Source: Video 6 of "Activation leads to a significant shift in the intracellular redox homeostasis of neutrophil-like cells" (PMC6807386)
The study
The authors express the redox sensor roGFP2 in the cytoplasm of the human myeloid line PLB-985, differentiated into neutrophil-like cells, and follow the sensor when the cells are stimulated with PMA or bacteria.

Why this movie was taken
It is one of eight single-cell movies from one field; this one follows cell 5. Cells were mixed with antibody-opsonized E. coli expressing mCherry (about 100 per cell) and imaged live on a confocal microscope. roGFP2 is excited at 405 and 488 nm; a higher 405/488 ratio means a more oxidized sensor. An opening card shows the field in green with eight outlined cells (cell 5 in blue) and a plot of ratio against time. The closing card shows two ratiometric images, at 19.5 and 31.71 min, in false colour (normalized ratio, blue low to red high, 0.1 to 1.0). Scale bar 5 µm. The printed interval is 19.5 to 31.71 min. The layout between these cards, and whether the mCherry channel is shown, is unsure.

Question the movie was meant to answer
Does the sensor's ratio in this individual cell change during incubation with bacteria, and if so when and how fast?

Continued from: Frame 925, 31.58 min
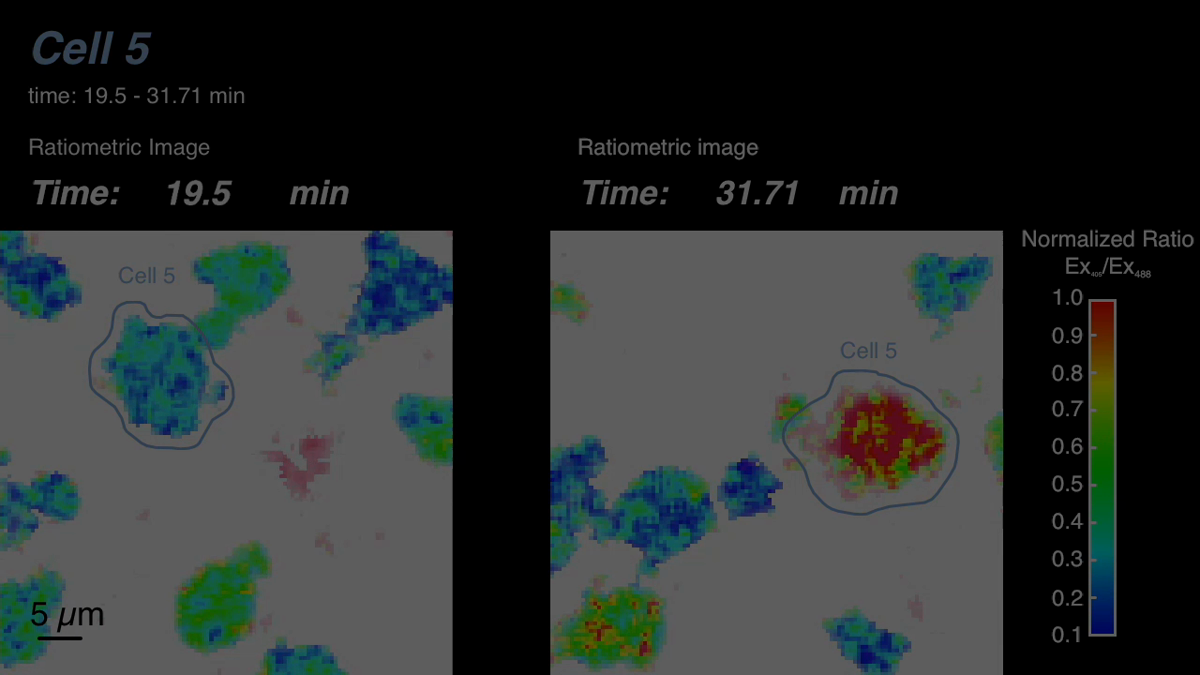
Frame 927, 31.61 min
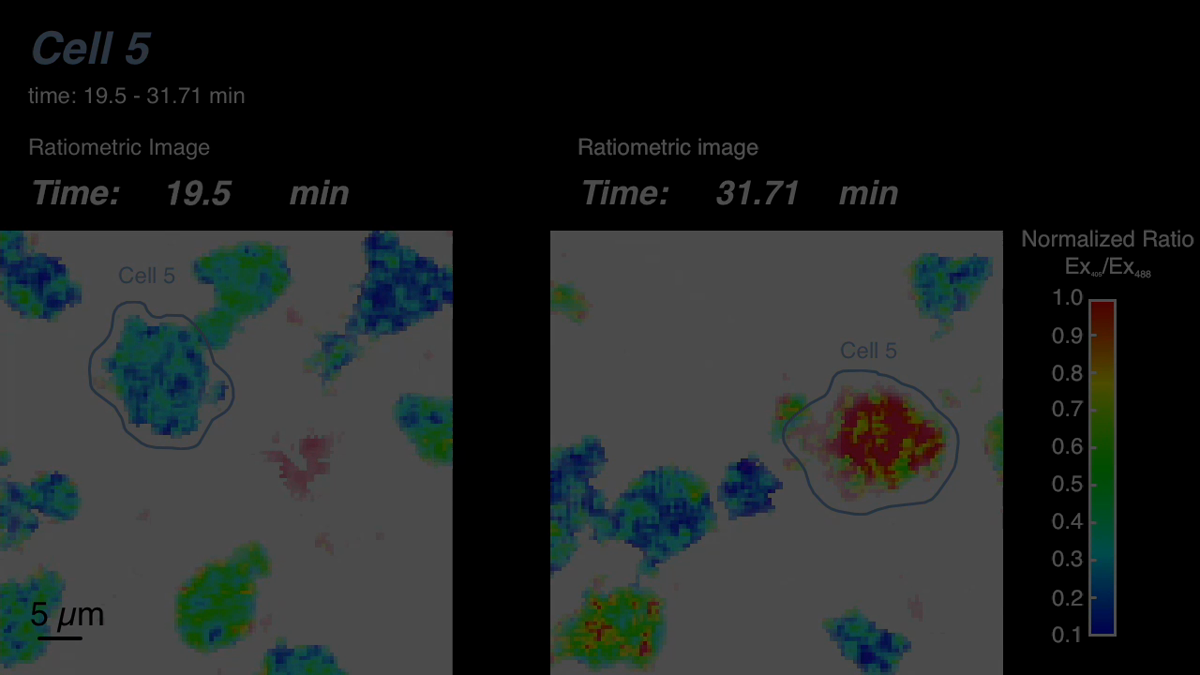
The cells do not change here: both images stay at 19.5 and 31.71 min while the card fades evenly, so cell 5's record still ends strongly oxidized, with any recovery unseen.

The held final image does contain a small patch at cell 5's flank, straddling its outline, where roGFP2 reads mostly about 0.4–0.7 with a few pixels near 0.9–1.0, against about 0.75–1.0 in the body. If this were cytoplasm openly continuous with cell 5, soluble sensor should mix with the body within seconds and read similarly. The patch is therefore possibly part of another cell or a pinched-off fragment. A thin, dim protrusion of cell 5 with a noisy ratio would look much the same, so it cannot be counted for or against local oxidation. NOX2 as the source and bacterial uptake as the trigger remain inferred.

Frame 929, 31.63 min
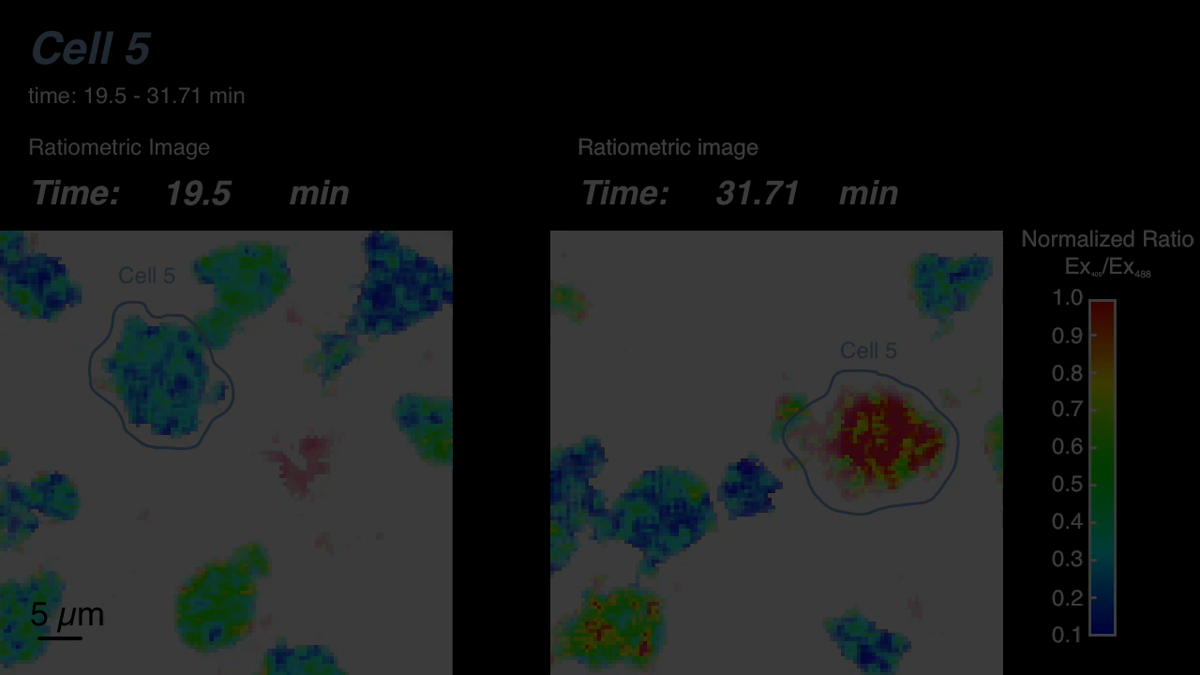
The cells do not change here: both images stay at 19.5 and 31.71 min while the card fades evenly, so cell 5's record still ends with its cytosolic roGFP2 at about 0.75–1.0, against about 0.2–0.35 at the start, and any recovery remains unseen.

The held baseline adds one small point. The neighbour whose narrow neck meets cell 5's upper edge reads about 0.35–0.5 in its body, somewhat above cell 5, although the two appear to touch. Each cell probably sets its own balance between oxidant supply and glutathione-dependent reduction, with little sharing of redox state across the contact. The difference is modest and the neck itself reads closer to cell 5, perhaps because signals blend at the boundary, so this only weakly supports cell-by-cell control. NOX2 as the source and bacterial uptake as the trigger remain inferred.

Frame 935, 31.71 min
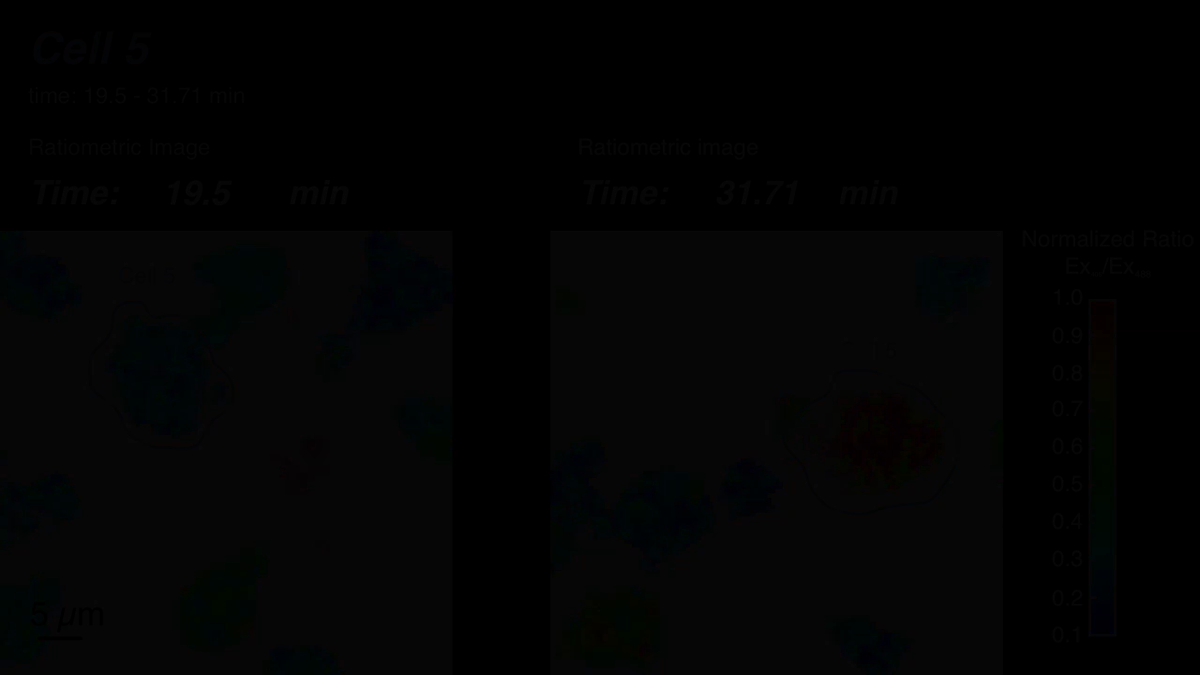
The cells do not change here: both images stay at 19.5 and 31.71 min while the card fades almost to black, and the coarser patchwork within the cells is compression of a nearly black picture, not a new redox pattern. Cell 5's record therefore ends with its cytosolic roGFP2 at about 0.75–1.0 over most of the body, up from about 0.2–0.35, and whether glutathione-dependent reduction later restores it remains unknown.

For this one cell, the movie shows an oxidation that is already clear by about 20.6 min, stalls near 25 min and reaches about 0.85 by 26.5 min before slowing, while several neighbours stay reduced. That spread favours triggering cell by cell. Bacterial contact and uptake, with NOX2 as the oxidant source, remain the likeliest but untested explanation.

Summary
Neutrophil-like PLB-985 cells take up antibody-coated *E. coli*, and their NOX2 and myeloperoxidase oxidize the engulfed bacteria [PMC5839695]. Cytoplasmic roGFP2 reports when oxidant supply outpaces glutathione- and glutaredoxin-dependent reduction in the host cell itself. At 19.5 min, cell 5 was largely reduced, with a mean normalized ratio near 0.33. An mCherry spot overlapped its edge from about 19.6 min, and two or three spots travelled inside its outline from about 20.4 min. The ratio reached 0.40 by 20.6 min, 0.52 at 22.35 min and 0.72 at 24.5 min. It stalled near 0.7 until about 25.6 min, rose again to 0.85 at 26.49 min, and crept to about 0.92–0.95 by 31.71 min, with no visible recovery. The cell crawled and reshaped throughout, and bacteria repeatedly lay against it. One neighbour stayed at 0.2–0.3 all along, while others rose later or only partly, which suggests cell-by-cell timing. Engulfment and NOX2 activity are inferred, since one optical plane without inhibitors proves neither.

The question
Yes: cell 5's ratio rises strongly, and the movie answers this clearly. Rate is also answered; onset only partly. The labelled 19.5 and 31.71 min images (playback 31.42 min) show the change, and the 22.35 min frame (playback 23.87 min) catches it in progress. The opening plot gives 0.062 per minute, from about 0.33 to 0.9–0.95. The images give the same range but an uneven climb: about 0.12 per minute from 22.7 to 24.1 min, almost nothing from 24.4 to 25.6 min, about 0.145 per minute to 26.6 min, then a slow creep. The ratio is clearly up by 20.6 min, but a start near 0.33 is above the roughly 0.15–0.2 typical of the field at 0 min in the paper's wide-field movie (Video 1), so oxidation may have begun before recording; the 16 min intercept is only extrapolated. Over half of the body ends at the top of the colour scale, so the late slowing may partly be saturation. Between the outlined end images, identity rests on continuity.

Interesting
1. Some cells overlapping mCherry signal stayed reduced, so contact does not promptly oxidize a cell. They may be late rather than resistant: in Video 1 the field's median ratio goes from about 0.15 at 0 min to 0.43 at 31.7 min and near 0.9 at 108 min. Plots for cells 1, 4, 6 and 8 climb at 0.014–0.035 per minute, so cell 5 is fast. Uptake number, NOX2 level or antioxidant capacity could set the delay. I am sure of the heterogeneity, not its cause. Inside/outside bacterial staining, z-stacks and NOX2-knockout controls would test this.

2. Cell 5 kept crawling while strongly oxidized, covering about 15 µm between 26.5 and 27.7 min and finishing about 20 µm from its start. Its actin machinery may tolerate this oxidation. I am fairly sure this is not drift, because neighbouring cells held their places, but focal changes contribute. Z-stacks and an actin reporter would help, and NOX2 inhibition would test whether oxidation affects speed.

3. The climb came in steps, without a clear gradient across the body. Successive bacteria may each add oxidant, or reductive capacity may be worn down in stages; a change of optical slice could also mimic a stall. The oxidant itself is open: unfused roGFP2 reacts slowly with H2O2 but fast with HOCl [PMC5839695], so glutathione oxidation relayed by glutaredoxin, or HOCl, could be the direct cause. I am fairly sure of the pattern, not the mechanism. A myeloperoxidase inhibitor, phagosome-anchored roGFP2, single-bacterium delivery and diamide/DTT calibration would help.

